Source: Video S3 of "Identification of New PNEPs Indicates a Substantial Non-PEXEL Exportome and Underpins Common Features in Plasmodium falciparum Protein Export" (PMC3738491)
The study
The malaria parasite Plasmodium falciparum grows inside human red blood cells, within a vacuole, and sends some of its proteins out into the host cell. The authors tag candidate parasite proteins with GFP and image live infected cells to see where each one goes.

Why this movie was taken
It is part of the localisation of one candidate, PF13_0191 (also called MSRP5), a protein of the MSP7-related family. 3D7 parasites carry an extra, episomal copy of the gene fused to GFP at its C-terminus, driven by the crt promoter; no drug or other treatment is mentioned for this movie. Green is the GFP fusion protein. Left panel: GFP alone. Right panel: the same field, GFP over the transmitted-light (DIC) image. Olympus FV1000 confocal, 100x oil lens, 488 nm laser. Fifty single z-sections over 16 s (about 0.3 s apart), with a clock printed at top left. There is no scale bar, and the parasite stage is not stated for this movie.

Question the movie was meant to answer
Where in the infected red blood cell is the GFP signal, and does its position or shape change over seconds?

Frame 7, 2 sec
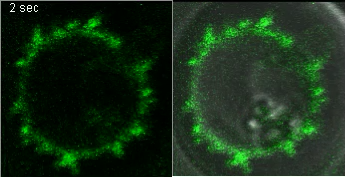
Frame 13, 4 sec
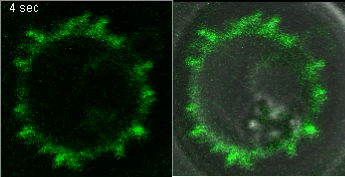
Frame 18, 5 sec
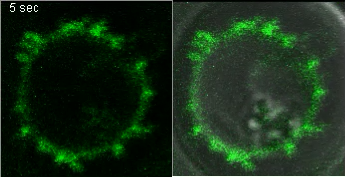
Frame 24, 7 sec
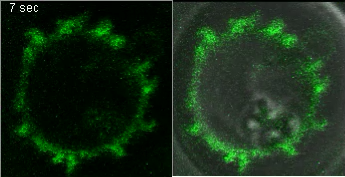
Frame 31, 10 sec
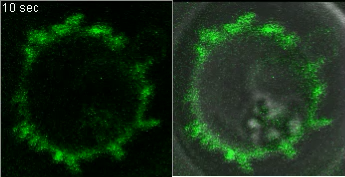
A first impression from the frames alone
One bead's base travels along the parasite's edge, joins its neighbour and stays there, leaving a bead-poor stretch behind. Seen: until about 4 sec this bead sits clearly apart from the leaning spike. Between about 4 and 7 sec it shifts along the rim toward the spike, while the spike leans toward it, and the two nearly join. It does not return to its first position by 16 sec, and the rim where it stood stays comparatively smooth. The notes stress fixed roots and treated this as a band or loop folding; a lasting one-way step differs from swaying. Inference: the root of a vacuole extension may slide in the fluid membrane, two pockets may coalesce, or MSRP5-GFP may drain from one pocket into a new one. Lateral mobility of tubule bases would mean they are not pinned to fixed contact sites.

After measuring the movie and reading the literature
One fluorescent bump shifts along a malaria parasite
In one red blood cell infected by a malaria parasite, a fluorescent bump at the parasite's edge shifts sideways within about two seconds and stays at the new place, but it does not merge with the neighbouring spike, and the movie cannot show whether its root moved or only the part sticking out.

The malaria parasite here wears a ring of fluorescent beads and short spikes made by MSRP5-GFP. The first reader said that one bead's base slid along the rim, joined a leaning spike, stayed there, and left a smooth stretch behind. This is one event, in one cell, in the only movie of this protein.

Two parts of that do not hold. The base was not shown to travel: close to the rim, the old site dims only gradually and partly, and the destination was already as bright before the step. And the bead does not join the spike: they stay two peaks, and the spike later moves off, reopening the gap.

What does hold is a lasting sideways step of the protruding bead. It keeps its place for fifteen frames, occupies intermediate positions for five, and then stays about 13 pixels further along, perhaps half a micrometre, to the end. Its old site empties to background and the new one brightens to match. A moving peak beats two fixed sites in all five transition frames, in both the middle and the outer band. Stage drift is under half a pixel. Five of ten tracked beads end where they began, so the ring did not rotate. Only one other bead of nine shows the same loss-and-gain pattern; three more lose signal without matching gain and may simply fade or leave the plane.

My preferred reading is that the protrusion shifted as a whole along the parasite's outer face. A fixed-rooted protrusion that swung over and stayed tilted is the strongest rival, and the weak near-rim result speaks for it. The bead may also have taken in a faint patch lying between it and the spike, once, at the resolution limit.

The proposed cause, a vacuole tubule sliding in a fluid membrane, is untested here and runs against the source paper, where a membrane dye did not label these protrusions. The authors also warn of overexpression, and the blot shows smaller bands besides the main one. Deciding needs volumetric imaging with a membrane marker and photoconversion of one bead; neither can be done here.

The paper already speaks of mobile protrusions and mobile peripheral foci. In its Video S2, one of three tracked foci of another protein travels along the edge, but returns. Dynamic vacuole-membrane domains in P. falciparum and motile vacuole tubules in P. berghei are published. What is left as new is a measurement of one lasting step, and so the score is low.

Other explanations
1) A protrusion rooted at a fixed point, in or out of the plane, swings over and stays tilted; only the outer part changes place (about 30%). For: the step is clear at 6-18 px from the rim and weak at 1-6 px, where signal at the destination existed already. Against: no return for about 9 s; near-rim old-site signal does fall by about a third.
2) Fading of one focus and brightening of the existing patch near 140 deg, or z-movement (about 15%). For: that patch exists beforehand; 3 other beads lose signal without gain. Against: intermediate peak positions in 5 of 5 frames in two bands.
3) Local flank deformation (about 5%). Inner edge at 140-160 deg changes mostly by under 2 px against 13 px; edge estimates at 165-170 deg are unreliable.
4) Rotation, drift, splice: excluded.
5) True coalescence with the leaning spike: contradicted, 0 of 1.

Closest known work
PMC3738491 (opened, passages): the same movie; reports mobile protrusions and mobile peripheral foci. Left as new: a measured lasting lateral step of one bead.
PMC7393353 Garten 2020 (opened, passages; movies not seen): the PVM domain structure shown by EXP2 is 'quite dynamic and variable' in P. falciparum, with remarkable flexibility of the vacuole. Same: signal rearranging along the parasite boundary. Differs: another protein, domains in the membrane rather than protrusions outside it.
PMC4518229 Matz 2015 (opened, passages): P. berghei vacuole tubules with vivid motility and undirected folding. Same: mobile surface protrusions. Differs: membrane-bound long tubules, another species and proteins; no travelling base in the passages read.
Other search hits were read as titles and openings only; none showed MSRP5 protrusions sliding or merging.

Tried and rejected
First kymograph: contour badly fitted on the left flank, discarded and remade. Ring rotation by cross-correlation failed late in the movie as beads faded; single-bead tracks used. In a check several tracks jump onto neighbours (near-rim 24, 131, 260, 300, 325; tip 58, 154) and were not used. My earlier reading that at least three other beads also slide was cut to one of nine after the old-site/new-site check. The near-rim windowed peak jump (154.9 to 144.3 deg) is not taken as base travel, because signal at 140-148 deg was already there. The unequal model test was replaced by one with no extra freedom. A check peak lists contain panel-border false peaks.

